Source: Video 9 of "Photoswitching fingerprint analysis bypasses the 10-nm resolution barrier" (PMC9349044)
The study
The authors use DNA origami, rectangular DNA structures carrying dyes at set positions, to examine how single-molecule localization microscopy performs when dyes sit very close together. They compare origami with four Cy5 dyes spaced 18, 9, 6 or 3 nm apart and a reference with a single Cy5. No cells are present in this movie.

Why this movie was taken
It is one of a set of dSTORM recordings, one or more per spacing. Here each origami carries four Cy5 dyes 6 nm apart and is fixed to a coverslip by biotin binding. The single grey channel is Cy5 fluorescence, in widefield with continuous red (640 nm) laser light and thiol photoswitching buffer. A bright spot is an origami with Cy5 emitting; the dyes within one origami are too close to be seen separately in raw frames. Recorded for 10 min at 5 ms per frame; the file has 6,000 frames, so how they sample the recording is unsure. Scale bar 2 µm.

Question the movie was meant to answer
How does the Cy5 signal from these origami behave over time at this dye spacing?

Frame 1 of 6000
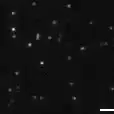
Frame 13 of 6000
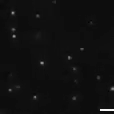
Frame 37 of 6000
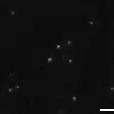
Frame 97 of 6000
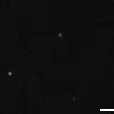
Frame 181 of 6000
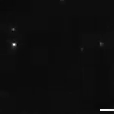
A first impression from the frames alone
Emission at 6 nm persists longer than at wider spacings or for a lone Cy5. By the summary's measurement, after the first tenth of the file an emitting origami is still lit ten frames later in about 28% of cases, against roughly 5 to 12% for single Cy5, 18 nm and 9 nm. Individual origami stay lit across many sampled moments (note 10, frames 589-625; note 12; note 15). Energy transfer to dark sister dyes is known from published work on this system and is usually discussed as speeding recovery and bleaching. A longer apparent on-time at the platform could arise if an emitting dye keeps reactivating its sisters, so that emission is relayed within one origami. That relay is inference. One recording at most spacings, laser power and compression remain rival explanations.

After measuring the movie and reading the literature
Close dyes stay or re-light for seconds, even late
In one recording of DNA tiles carrying four dyes 6 nm apart, a tile seen lit after the first tenth of the file was lit again about a second later in 26% of cases, against 5-8% for single or widely spaced dyes; flicker in bursts, with dyes switching each other back on, is the likely but untested cause.

The first reader saw something real, in one recording. With four Cy5 dyes 6 nm apart, a DNA tile that is lit after the first tenth of the file is lit again ten file frames later in 26% of cases (about 128 of 497; site-bootstrap interval 19-32%). The figure is 5% for one dye (8 of 170), 8% at 18 nm (49 of 594) and 7% at 9 nm (74 of 1,035). The gap survives threshold changes, is steady through the late file, and is not copied compression blocks. It is not universal: 44 of 98 sites contribute, 80% of runs are single kept frames, and 24 of 372 span three or more. The wide and single-dye movies also show a weak excess over chance. One of two 3-nm movies is raised (13 of 60); the other is inconclusive (6 of 53). There is no second 6-nm field.

The decisive tests - consecutive 5-ms frames, dye identity, lifetime - cannot be run on these files, so the cause is untested. 'Longer on-time' is nevertheless unlikely. The cumulative counts resemble the paper's ten-minute curves, putting ten file frames near one second, while the paper's on-times are nearly all under 60 ms and similar at every spacing. In illustrative simulation, chains of short flashes with 10-20 ms gaps come near the measured decay, and independent switching does not. I infer bursts of flicker in which a lit dye puts dark neighbours back on.

Three results count against this. Re-lighting after a dark kept frame is barely above baseline (2.4% v 1.5%), so gaps were not shown. Runs are brighter than isolated spots at 6 nm, but not in either 3-nm movie. And a weak persistence in the single-dye movie cannot be a relay. Truly long on-periods in some tiles, or different power or buffer in this recording, remain open.

The relay is not new. The source paper proposes on-state repopulation by energy transfer, and a 2026 modelling paper from the same group builds that mechanism. Late bursts are visible in the source's plots: one of three 6-nm traces has a dense block near 120 s, and 3-nm traces burst around 20-30 s. Several extended and supplementary figures, including the photon-coincidence figure, were not opened. What is left is one number for late persistence, from one field; raw data from several fields would decide what it means.

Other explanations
1. Truly long on-periods in some origami (mixture of on-times): 15%. For: no dark gap is demonstrated; the reference has one site with a run of 6. Against: paper's on-times at 5 ms are similar at all spacings, though pooled histograms could hide rare long periods.
2. Lower laser power, different buffer or sample variation in this one recording: 17%. For: one field, different crop (114 v 128 px) and display scaling; low power slows blinking (Extended Data Fig. 5); the 6- and 3-nm cumulative curves swap order with scavenger (Supp. Fig. 3b). Against: Methods give about 5 kW/cm2; one 128-px 3-nm movie is also raised.
3. Compression ghosts or threshold: 3%. For: frozen blocks. Against: patch and threshold tests.
4. Few odd sites, clumps or chance: 3%. Against: 44 of 98 sites, bootstrap by site, shuffle 0.016.
5. Different frame sampling between files: 2%. Against: the cumulative curves share one 600-s axis.

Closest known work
PMC9349044 (source, opened): same movie, early flicker, on-state repopulation by energy transfer. Differs: stresses the first seconds and minutes, reports similar on-times, does not number late bursts.
PMC13197066 (Ebert, Sauer, Doose 2026, opened), nearest other paper: simulates up to four Cy5 with transfer from the excited dye to the long-lived off-state; a dark dye must be rescued before the donor turns off, so on-states coincide - the relay proposed here. Its simulation gives 'not enough short OFF periods' at short spacing. Differs: cumulative counts and on/off histograms; no seconds-scale late persistence in the parts read; S1 traces not seen.
PMC6538533, PMC4444241 (listings only, not opened): red cyanine blinking, no dye spacing in the openings shown.
Left as new: only the late persistence number (0.26 at about 1 s in one field).

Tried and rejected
Threshold sweeps, amplitude quartiles, thirds of the file, site bootstrap, within-site shuffle and near-identical-patch test did not remove the effect. Looking for dark gaps inside bursts failed: 0.024 v 0.015 baseline. Brighter runs as a sign of several dyes did not repeat at 3 nm. Consecutive frames could not be viewed. Dye identity is not testable (about 0.14 µm pixels, compressed). DNA-PAINT movies not opened: different mechanism, and the five-movie limit was used on dSTORM.

